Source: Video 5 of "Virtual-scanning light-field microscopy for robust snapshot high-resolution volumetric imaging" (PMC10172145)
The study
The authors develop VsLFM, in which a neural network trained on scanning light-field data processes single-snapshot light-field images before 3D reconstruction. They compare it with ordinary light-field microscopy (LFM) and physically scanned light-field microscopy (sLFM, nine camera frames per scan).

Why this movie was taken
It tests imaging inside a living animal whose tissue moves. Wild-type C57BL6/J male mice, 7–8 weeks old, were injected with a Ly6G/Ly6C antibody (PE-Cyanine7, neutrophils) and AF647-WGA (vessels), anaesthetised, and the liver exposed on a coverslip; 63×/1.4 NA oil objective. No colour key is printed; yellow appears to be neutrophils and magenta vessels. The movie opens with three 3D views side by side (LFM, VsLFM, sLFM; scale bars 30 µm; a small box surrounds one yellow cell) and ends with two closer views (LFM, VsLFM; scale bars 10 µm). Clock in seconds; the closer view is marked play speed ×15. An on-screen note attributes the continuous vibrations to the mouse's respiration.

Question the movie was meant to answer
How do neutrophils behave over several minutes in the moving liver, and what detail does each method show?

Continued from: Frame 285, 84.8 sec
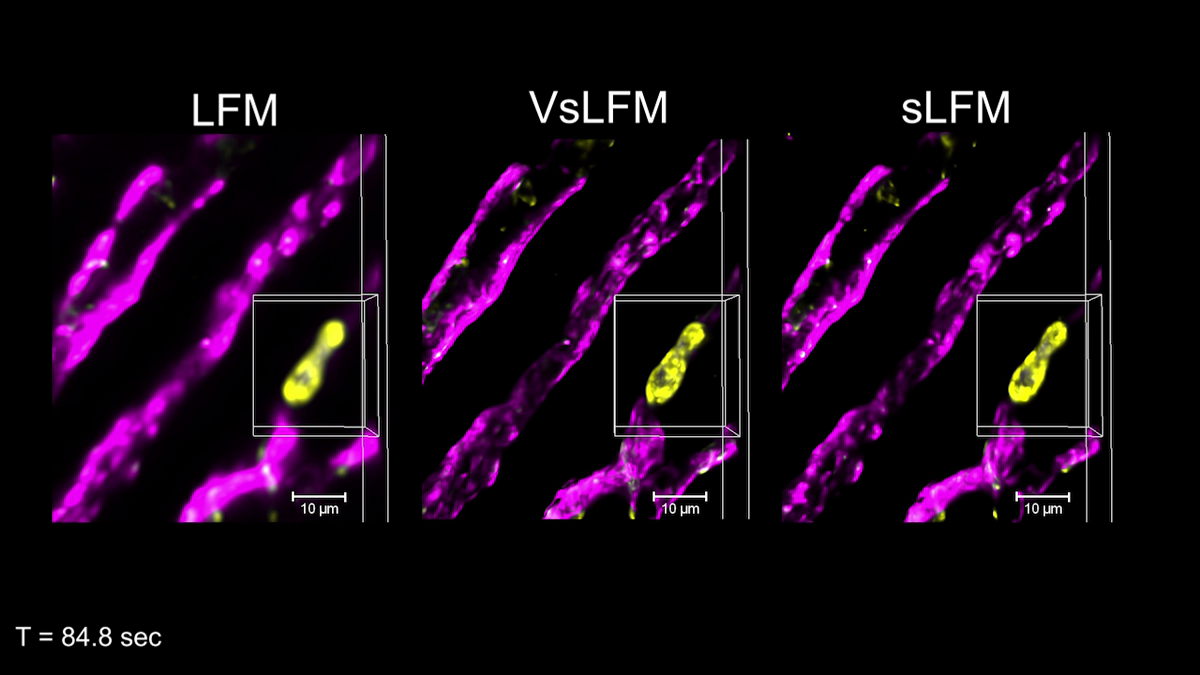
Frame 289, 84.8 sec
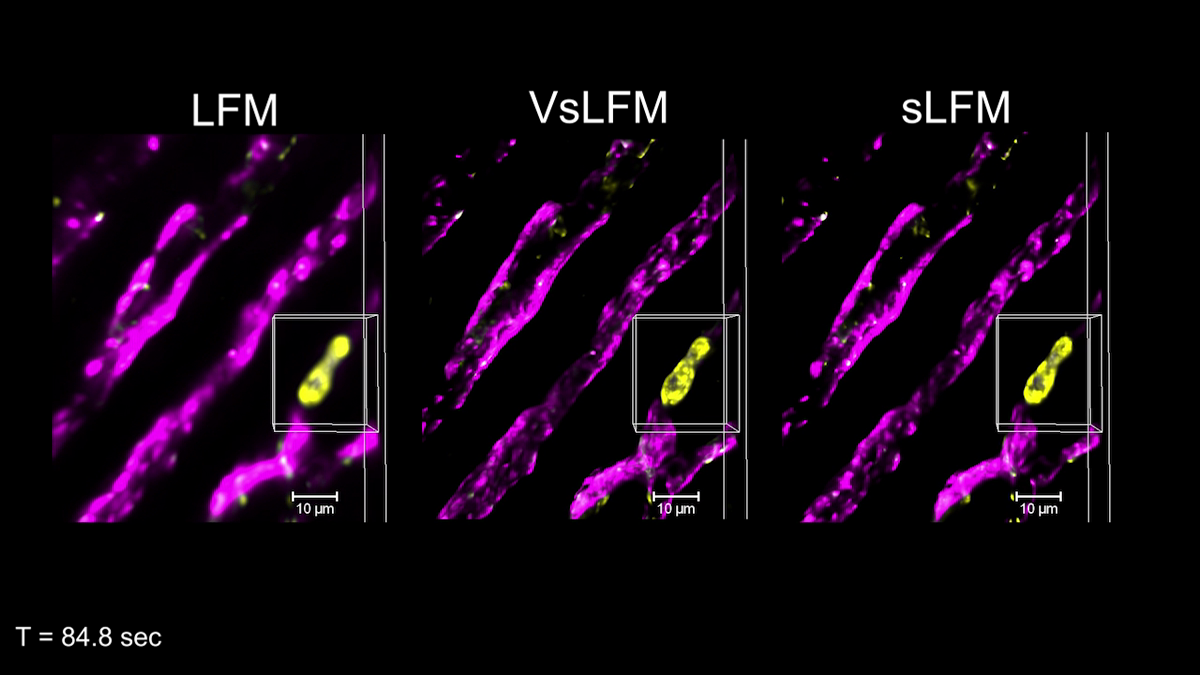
The neutrophil is still held at 84.8 s, about 17 µm long, so the widening view adds nothing on crawling or reshaping.

The newly revealed tissue shows more of the paired WGA-labelled strands. They converge at one end, where a fainter trail of WGA continues, and spread to roughly 12 µm apart at the other. The narrow end could be a single sinusoid with both walls visible. The wide end, though, matches the 10–12 µm gaps I read as hepatocyte plates, so two sinusoids merging around hepatocytes is at least as likely. If so, the stringy Ly6G/Ly6C signal between them need not lie in lumen.

A small speck carrying both labels also appears well away from the neutrophil, resembling those at its vessel junction. Such specks are therefore not confined to this cell's path, which modestly favours antibody held by Kupffer cells or endothelium, though fragments from other neutrophils remain possible.

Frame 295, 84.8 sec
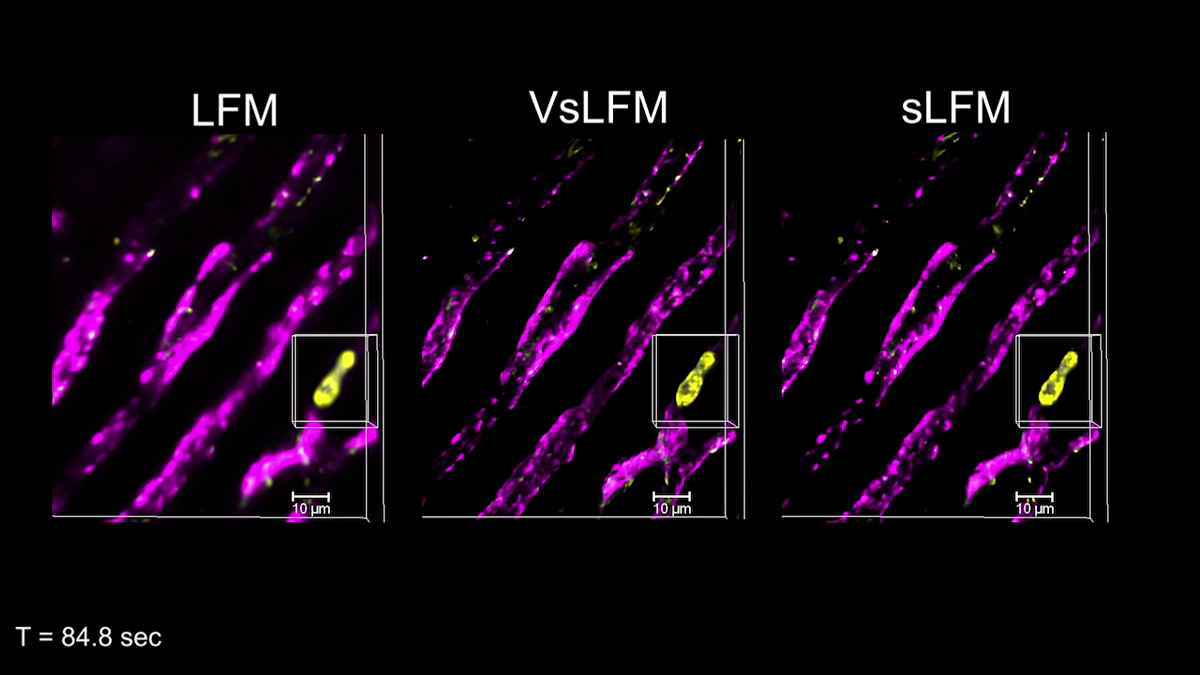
The neutrophil is still held at 84.8 s, about 17 µm long, so the widening view adds nothing on crawling or reshaping.

The wider tissue does help with the paired WGA-labelled strands. Beyond their wide end, patchy WGA continues along nearly the same line, and the fainter trail continues beyond their narrow end. One vessel track therefore seems to enter and leave the pair, which fits a single sinusoid widening to about 11 µm with both walls visible, or one splitting briefly around tissue and rejoining. My previous note gave too much weight to two separate sinusoids merging.

Another WGA-rich sinusoid appears farther from the neutrophil, and the speck carrying both labels lies at its tapering end. More Ly6G/Ly6C signal forms a thin, beaded line along the vessel beyond the strands. This repeated placement along vessels supports antibody held by endothelium or Kupffer cell processes, although membrane strands left by neutrophils could look the same.

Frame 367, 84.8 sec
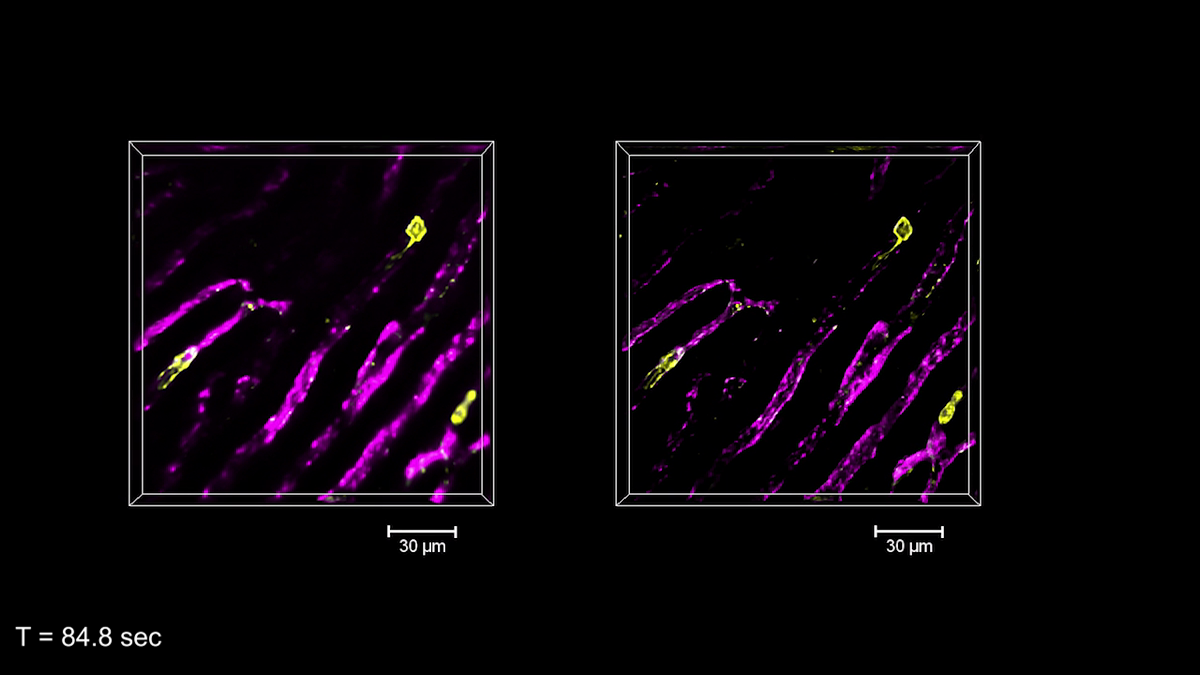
The neutrophils and sinusoids are still held at 84.8 s. The view has only widened to the whole volume, about 160 µm across, so crawling and reshaping remain untested.

The wide view does correct one inference. The speck carrying both labels is not clearly away from neutrophil paths: the upper cell's tail points along a faint, beaded WGA track that leads to this speck, roughly 50 µm from the cell body, and on into a WGA-rich sinusoid. Similar specks sit at a vessel junction about 30 µm along the sinusoid from the third cell. This makes membrane shed by passing neutrophils more plausible than I allowed, though antibody held by Kupffer cells or endothelium remains possible.

The third cell, about 23 µm long, shows strong overlap with WGA where its compact end meets the vessel, which fits close contact with endothelium or WGA on its own surface. Its "strands" may partly be the two labelled edges of one elongated cell.

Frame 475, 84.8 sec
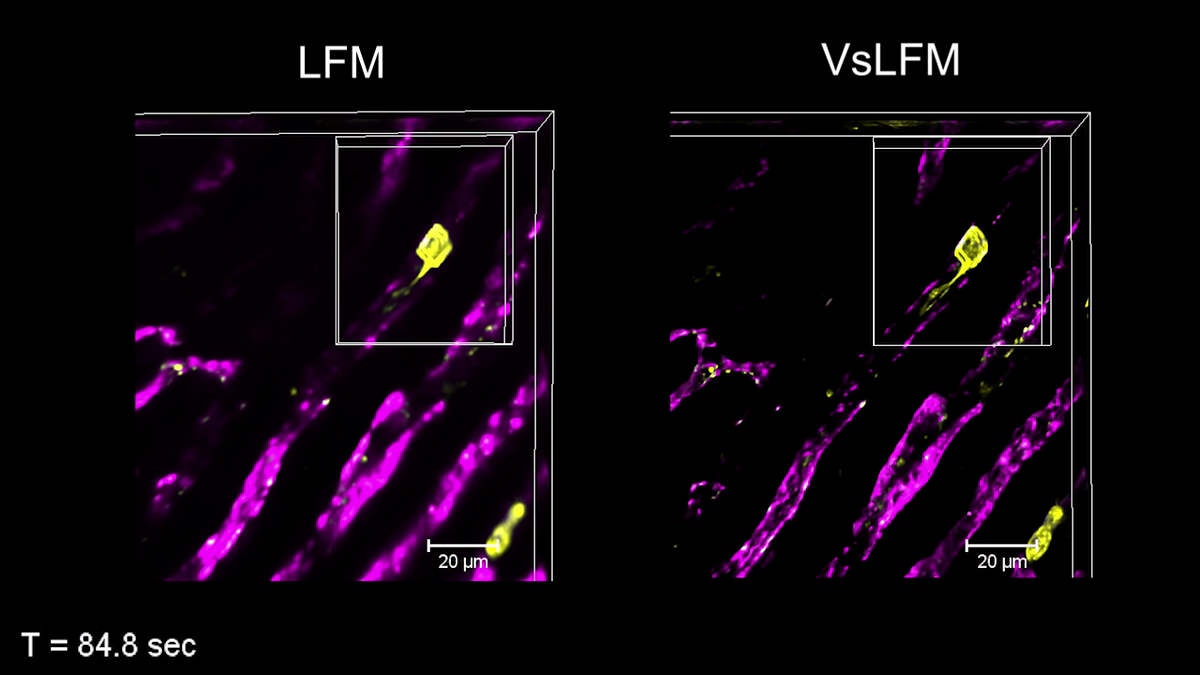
The upper neutrophil becomes the focus, but it is still held at 84.8 s, so its larger, brighter appearance comes from the closer boxed view, not from growth or new surface antigen.

This cell is organised differently from the elongated one. Its angular body, about 8 by 11 µm, narrows abruptly into a thin stalk, and VsLFM shows the stalk fraying into two or three faint strands. With these included the tail is nearly 20 µm long, so my earlier 15 µm was slightly short. The strands run along patchy WGA signal, probably a weakly labelled sinusoid wall, which fits membrane held at several endothelial attachment points.

If these are retraction fibres at the rear, the body should move away from them while their far ends stay fixed to the vessel. Membrane tethers pulled out by blood flow, or a leading protrusion, could look similar at one moment. The compact body suggests it is not tightly squeezed by the vessel.

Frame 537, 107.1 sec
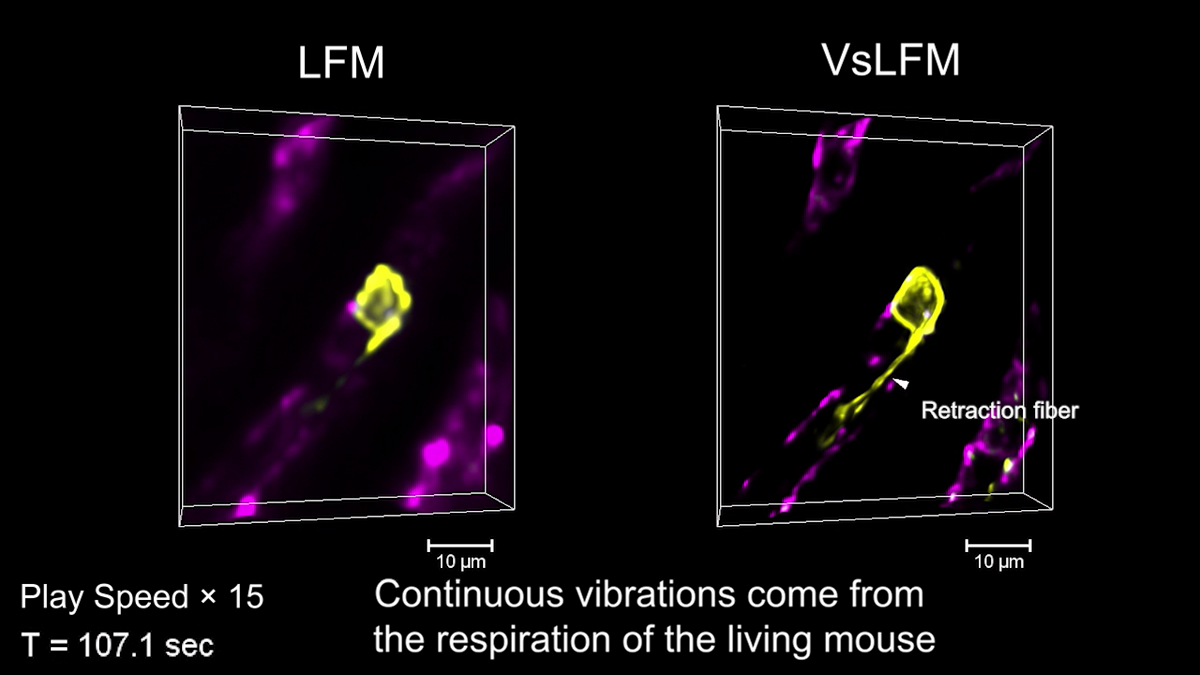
The upper neutrophil now appears to crawl along its sinusoid while a tail of membrane stays attached behind it. Measured against nearby WGA-labelled wall spots, its body moves about 3 µm away from the tail in 22 s. This displacement relative to the vessel is not simply breathing motion, although the turning view makes the distance approximate. The speed, near 8 µm/min, fits neutrophil crawling in sinusoids in other work.

The tail's far end stays beside the same vessel stretch as the stalk lengthens to about 22 µm, which supports the authors' label of retraction fibre and argues against a leading protrusion. Its frayed end is still forked, so membrane probably remains held at more than one point on the wall. Probably, actin growth at the front and myosin contraction at the rear move the body while a few adhesions hold membrane on the endothelium. Slow drag by blood flow could stretch a tether similarly.

The body keeps nearly the same proportions, about 1.3 times as long as wide, so it advances as a compact cell without a clear change of shape. VsLFM shows the stalk continuous where LFM loses it, so the tail has not snapped.

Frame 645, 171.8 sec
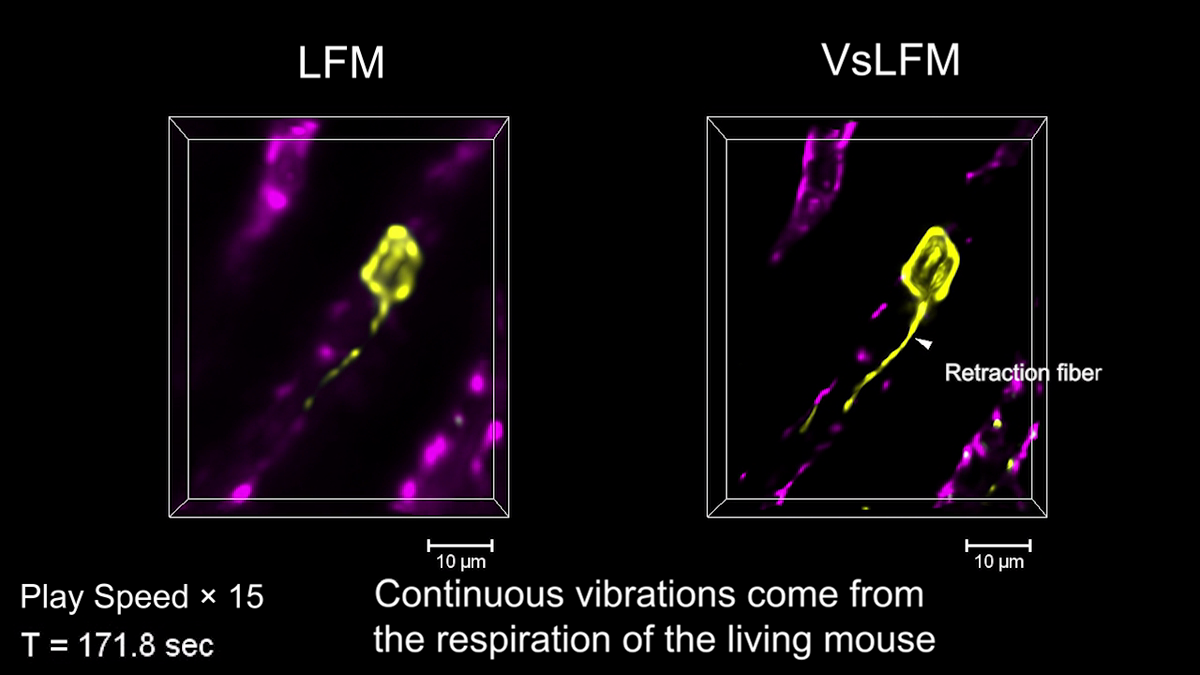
The neutrophil keeps crawling along its sinusoid, but more slowly. Its body moves about 6 µm further from nearby WGA-labelled wall spots in 65 s: roughly 6 µm/min until about 144 s, then about 4 µm/min, so it slows without stopping. A WGA spot that touched its flank is left behind, and two WGA spots within its outline also keep their place as the body slides past, so these are probably endothelium above or below the cell and not label carried on it.

The main strand's far end stays fixed to the same wall stretch as the body leaves, which strengthens the retraction-fibre reading. The broad wedge at the cell's rear thins to a sharp neck, probably as rear contraction draws cytoplasm forward and leaves a membrane-rich strand. The forked end resolves: the branch nearest the wall fades between about 130 and 150 s, leaving a short, apparently separate piece on the wall beside the main strand. That branch may have broken or thinned below detection, a possible source of neutrophil-derived specks.

The body stretches to about 8 by 11–12 µm and stays angular, consistent with continuing cortical remodelling.

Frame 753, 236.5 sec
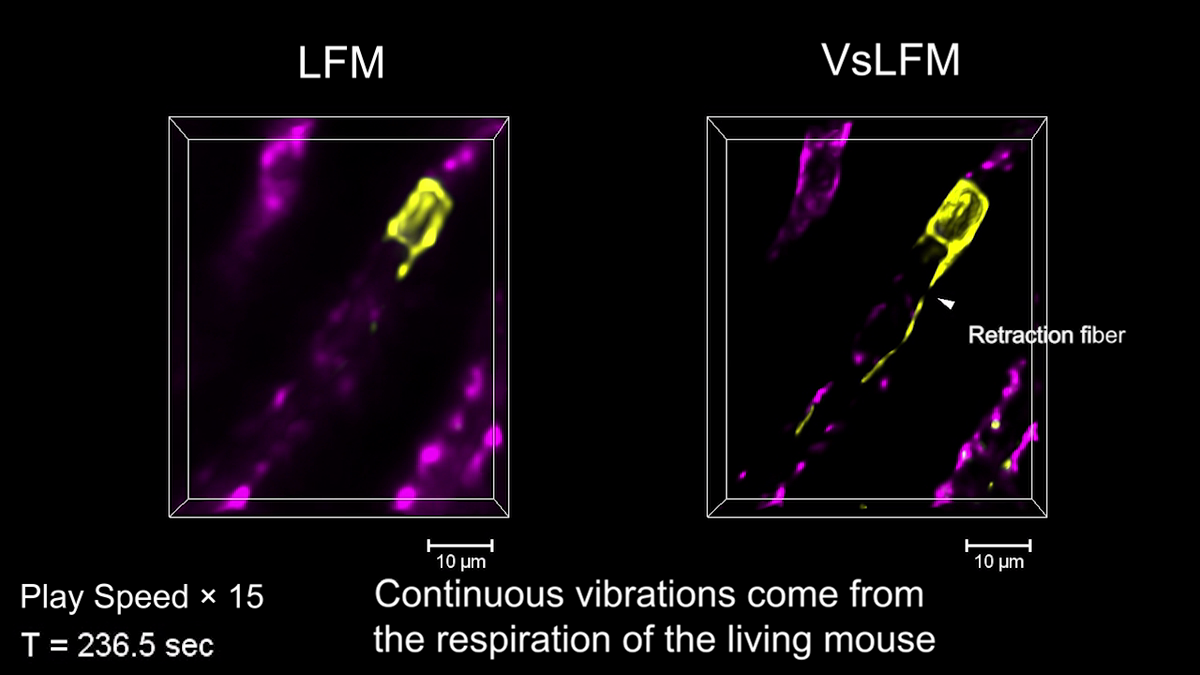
The neutrophil picks up pace again and runs ahead of its rear membrane. Its body advances about 9 µm along the sinusoid in 65 s against WGA-labelled wall spots that hold their place. It spurts at about 11 µm/min from roughly 178 to 200 s, then eases to about 7 µm/min, so the earlier slowing was temporary. Its front now reaches the next WGA-rich stretch of the same vessel line, and the narrower, straighter-sided body suggests the lumen is guiding it.

The retraction fibre grows fainter and beaded, with near-breaks from about 220 s just behind the tapering rear and at a bend 8–9 µm from its far end. Membrane drawn out faster than it is supplied probably thins this way; the separate piece on the wall brightens meanwhile, so bleaching does not explain the fading. I had called the far end fixed, but between about 175 and 225 s the main strand's end comes to lie about 5 µm closer to the cell. It may have let go and recoiled, or thinned below detection. The separate piece stays on the wall, supporting shed membrane as one source of the specks.

A second short spike trails from the other rear corner, probably another adhesion releasing late.

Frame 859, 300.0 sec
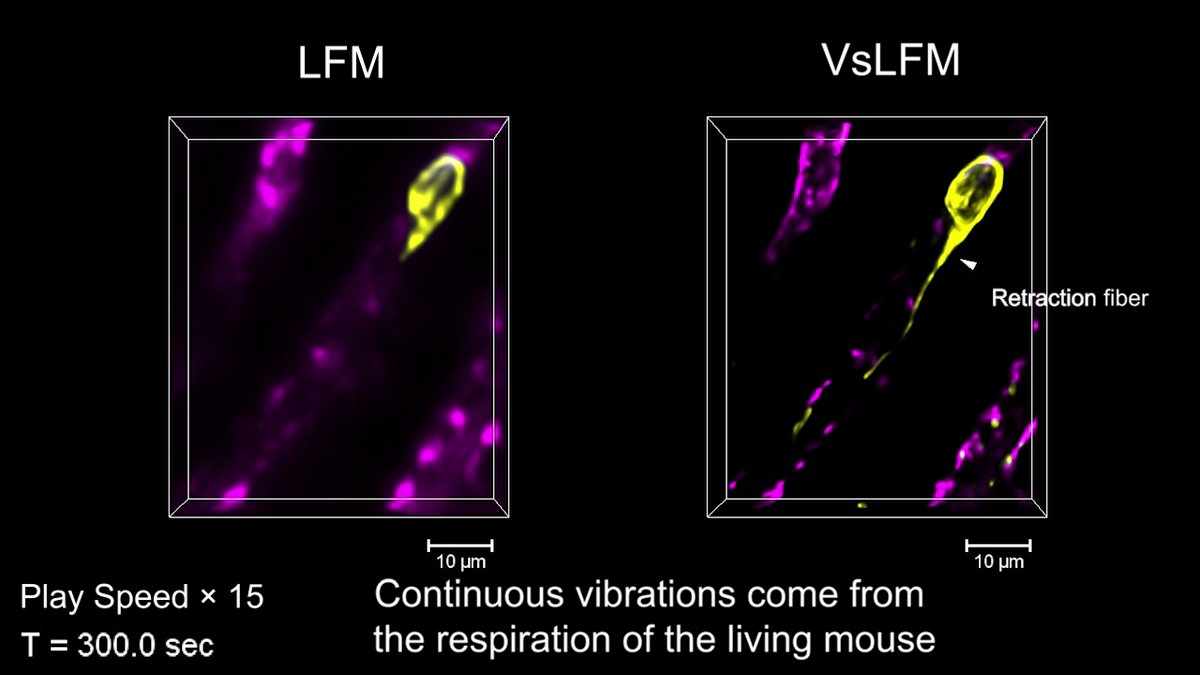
The neutrophil advances about 4 µm along its sinusoid, at about 5 µm/min for the first 40 s and then 2–3 µm/min, slowing without a clear stop. WGA-labelled walls hold their place, so this is crawling rather than breathing motion. Its front moves over the WGA-rich stretch, where the two labels overlap. Close endothelial contact could be slowing it, but its speed dipped before, so ordinary variation in crawling is just as plausible.

The rear spike thins and parts near 240 s. Its base merges into the body, while its tip stays on the vessel as a fleck about 1 µm long that remains in place, at times too faint to detect, and shows again at 300 s. The side adhesion therefore probably gave way by leaving a little membrane behind. The two-cornered back rounds into a teardrop that funnels into one retraction fibre.

The near-break behind the rear fills in unevenly and is closed by about 275 s, so the fibre there had probably only thinned. The gap at the bend instead widens to 3–4 µm, so the last 6 µm may now be separate. The far end keeps its place while the whole trail lengthens from roughly 19 to 23 µm, but with that gap its fixed position no longer shows that the cell is still tethered. The older detached piece also remains beside the wall.

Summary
Neutrophils in liver sinusoids adhere to the endothelium, which WGA outlines, and crawl by extending the front, contracting the rear and releasing old adhesions. At 84.8 s, three Ly6G/Ly6C-labelled cells show different shapes: compact with a thin tail, elongated with a waist, and split into strands along a vessel. Only the tailed cell is then followed in time.

From 84.8 to 300 s it advances about 22–23 µm along its sinusoid, averaging about 6 µm/min. WGA-labelled wall spots hold their place, including some seen through the cell's outline, so breathing does not explain this. Its speed falls from about 8 to 4 µm/min by 172 s, peaks near 11 µm/min at 178–200 s, then declines to 2–3 µm/min near 300 s without a clear stop. Its body lengthens from angular to narrow to teardrop-shaped, while its rear draws out a retraction fibre, a trail about 23 µm long that fades and thins to near-breaks. The main strand's far end keeps its place until about 175 s and again from about 225 s, after a shift of about 5 µm. A branch of the tail stays on the wall as a separate piece, and a rear spike leaves a small fleck. Adhesion and rear contraction probably explain this, but neither was labelled.

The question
The movie answers this partly. The 84.8–300 s close views clearly show one neutrophil crawling at varying speed, reshaping and leaving a retraction fibre. One cell over about 3.6 minutes cannot represent neutrophils generally, and the elongated and stranded cells were not followed.

LFM shows the body's shape and movement and a broken line of fibre until about 200 s, but loses most of the fibre afterwards. VsLFM shows a nearly continuous fibre, its late gaps, the detached piece, the small fleck and patchy vessel walls. At 84.8 s, VsLFM and sLFM show similar cell outlines and vessel texture, though finer patches differ. sLFM is absent from the close sequence, so its handling of motion and the later fibre detail go unchecked.

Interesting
1. The neutrophil seems to leave membrane on the wall at least twice: a branch separates by about 150 s and remains at 300 s, and a spike tip parts near 240 s. In other work, migrating cells form vesicles called migrasomes on retraction fibres, which bind WGA more strongly than the fibres do [PMC6389894], so some specks carrying both labels could be such vesicles. Kupffer cells can also rip trailing fragments from crawling, antibody-coated iNKT cells in sinusoids [PMC5585239], and these neutrophils carry antibody. I am fairly sure of the first piece, less of the faint fleck, and unsure of the mechanism. A membrane reporter without the antibody, with F4/80 labelling of Kupffer cells, would test this.

2. The cell slows and speeds up while its rear spike and fibre change. Its fastest spell roughly overlaps the shift in the fibre's far end, so adhesion release could set its pace, but chemical cues or blood flow could too. The speed changes are fairly secure; their cause is a guess. Blocking integrin Mac-1 or myosin, with flow tracers and many cells, would separate these.

3. Both closely viewed neutrophils occupy WGA-poor stretches. Surface sugars might affect adhesion, or staining may be uneven; a cell-free weak stretch and the third cell's WGA overlap caution against a rule. Confidence is low. A second endothelial marker and imaging before and after neutrophils arrive would test it.

